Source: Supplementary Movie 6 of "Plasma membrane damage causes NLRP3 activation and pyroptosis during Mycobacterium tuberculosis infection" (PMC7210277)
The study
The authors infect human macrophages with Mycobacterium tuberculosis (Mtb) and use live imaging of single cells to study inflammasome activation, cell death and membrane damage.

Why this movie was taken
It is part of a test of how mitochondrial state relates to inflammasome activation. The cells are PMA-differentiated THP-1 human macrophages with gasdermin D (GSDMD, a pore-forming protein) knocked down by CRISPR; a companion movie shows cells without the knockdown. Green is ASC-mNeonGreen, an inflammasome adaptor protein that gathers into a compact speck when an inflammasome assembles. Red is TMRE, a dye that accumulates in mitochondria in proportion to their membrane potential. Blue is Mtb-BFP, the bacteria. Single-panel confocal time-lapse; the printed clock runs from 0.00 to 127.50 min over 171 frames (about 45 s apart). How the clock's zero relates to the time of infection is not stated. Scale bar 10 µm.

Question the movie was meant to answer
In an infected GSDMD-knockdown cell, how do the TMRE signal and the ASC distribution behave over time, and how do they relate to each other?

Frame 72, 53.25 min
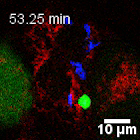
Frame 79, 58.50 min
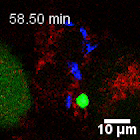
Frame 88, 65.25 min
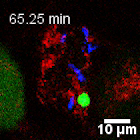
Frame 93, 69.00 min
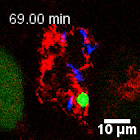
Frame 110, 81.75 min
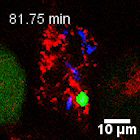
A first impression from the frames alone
Mitochondria recharge and overshoot after the first TMRE loss, with the inflammasome fully assembled. Seen: TMRE falls to about half its starting level by 58.50 min, barely recovers until 63 min, then rises in every part of the network to nearly 1.5 times the start at 72-76 min before falling again. The cell had already stopped narrowing by about 61.50 min, and the TMRE-rich neighbour does not brighten. Known: TMRE follows both mitochondrial and plasma-membrane potential, and concentrated dye can self-quench. Inference: without GSDMD pores, a cell with a speck may pass through a hyperpolarised phase before dying, for example from reduced proton use by ATP synthase or blocked ATP/ADP exchange. That would make post-speck mitochondrial failure a multi-stage, partly reversible process. Dye unquenching or thickening in depth could produce the same rise.

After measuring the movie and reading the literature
Dying macrophage's mitochondria refill with dye before failing
In one tuberculosis-infected macrophage with gasdermin D knocked down, the mitochondria lost half of a charge-sensing dye 28-38 minutes after the inflammasome formed, took it back up to about 1.3 times the starting signal, and then lost it for good; whether their own charge exceeded the start is not shown.

Gasdermin D pores normally finish a macrophage within minutes of inflammasome assembly, and mitochondrial charge goes with it. In 2 of 2 gasdermin-sufficient control cells TMRE falls to about a tenth and does not return. Movie 6 asks what happens when gasdermin D is knocked down. The paper reports that the immediate drop is abolished; its TMRE and DRAQ7 plots both end about 19 min after the speck. The movie continues for over 100 min.

What cannot be tested should come first. This is one cell. The only other knockdown movie stops 12 min after its speck. No z-stack, voltage dye, caspase, cytochrome c or membrane-integrity marker is available for it.

The event itself is clear. The speck forms at 21 min and TMRE holds for 27 min. It then falls quickly at 49-50 min and more slowly to 0.44-0.48 of baseline. From 63 min the network refills to about 1.3 times baseline at 72-75 min, then fades and collapses at 97-99 min. Clipping makes 1.3 a floor; the black level makes the range 1.26-1.48. All four regions rebound, by unequal amounts. The right neighbour dims, speck and bacteria keep their size, and structures brighten in place after narrowing has stopped. Five other cells or regions whose signal also fell show rebounds of at most 0.19, against 0.85 here.

What the refill means is less settled, and one measurement went against the strongest reading. Nuclear TMRE, a rough guide to cytosolic dye, doubles from trough to peak and stands 3-4 times above baseline, so the mitochondria-to-nucleus ratio recovers about 1.5-fold but stays below its starting value. The test is weak, because nuclear signal is faint and blurred. Still, it favours partial mitochondrial repolarisation plus more dye in a shrunken or plasma-membrane-hyperpolarised cell, over mitochondria charged beyond their original state. The network has also rearranged since the loss. Unquenching is unlikely at 10 nM TMRE.

The likely setting is the known back-up route in gasdermin-D-deficient cells: caspase-1 cleaves Bid, mitochondria depolarise and fragment, and secondary necrosis follows. Narrowing and fragmentation fit; the cause is inferred. Recovery of potential after cytochrome c release is known in HeLa cells, 149 of 228 after glucose. What seems new is a refill between first loss and collapse in a speck-positive, gasdermin-D-depleted macrophage; I found none in the passages read, and a 2011 single-cell bioenergetics paper could not be opened. Following many knockdown cells for two hours after the speck, with DRAQ7, a voltage dye and z-stacks, would decide whether it is a stage or an oddity.

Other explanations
(1) Plasma-membrane hyperpolarisation as the main cause: 25%. For: background-subtracted nuclear TMRE rises from trough to peak 4.0 to 7.8 (upper) and 11.3 to 23.2 (lower), about 2-fold, against about 3-fold in the brightest mitochondrial pixels; relative to baseline it rises 4.3- and 2.9-fold, more than the mitochondria; upper stays at 7.0 while mitochondria fade. Against: nuclei shrink and collect blur, and the mitochondrial rise from trough is larger still. (2) Vertical rounding or compaction: 25% for the overshoot, under 10% for the whole refill. For: narrowed cell, single slice, rearranged network. Against: narrowing ended by 62 min; growth is in place with speck and bacteria steady. (3) Dye unquenching: 5%. TMRE was 10 nM and kept in the medium; no large diffuse burst at first loss, though nuclear signal is above baseline in the trough (4.0 vs 1.8). (4) Gain, focus, rescaling: 3% (neighbour falls, background flat; small left-cell drift noted). (5) Reversible depolarisation from bacteria or light, unrelated to the speck: 15%, not excluded. The first reader's ATP-synthase or ATP/ADP-exchange ideas are untested. Rivals overlap.

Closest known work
Nearest: PMC7190276 (passages opened): Gsdmd-/- macrophages lose mitochondrial potential and fragment by 30-60 min of inflammasome activation; Bid cleavage is required, then secondary necrosis. Same loss, fragmentation and delayed death; what is left as new is the refill between first loss and collapse. PMC6505044 (passages opened): caspase-1 drives Bid-dependent apoptosis with depolarisation in GSDMD-null cells; potential by flow cytometry. PMC6294780 (passages opened): single-cell TMRM; GSDMD-/- macrophages stay polarised during imaging after LPS transfection; single-cell supplement not seen. PMC5520905 (passages opened): HeLa cells depolarise at cytochrome c release and 149 of 228 recover TMRM after glucose addition; same loss then recovery, but drug-induced and glucose-triggered. PMC7210277 (opened): source, early window only. Not readable: Huber 2011 (PMC3094064), which may contain post-release recovery or overshoot.

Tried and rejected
Gain or rescaling (right neighbour and background do not brighten). Spliced or repeated frames. Focus shift. Black-offset dependence. Area effect: brightest 800 pixels 166, 84, 234 at baseline, trough, peak. Chance rebound in other falling cells: at most 0.19 against 0.85. Rejected from my own first draft: that both neighbours were flat (the left cell drifts up slightly), and a 40% chance of true mitochondrial hyperpolarisation, lowered to 20% by the mitochondria-to-nucleus ratio.

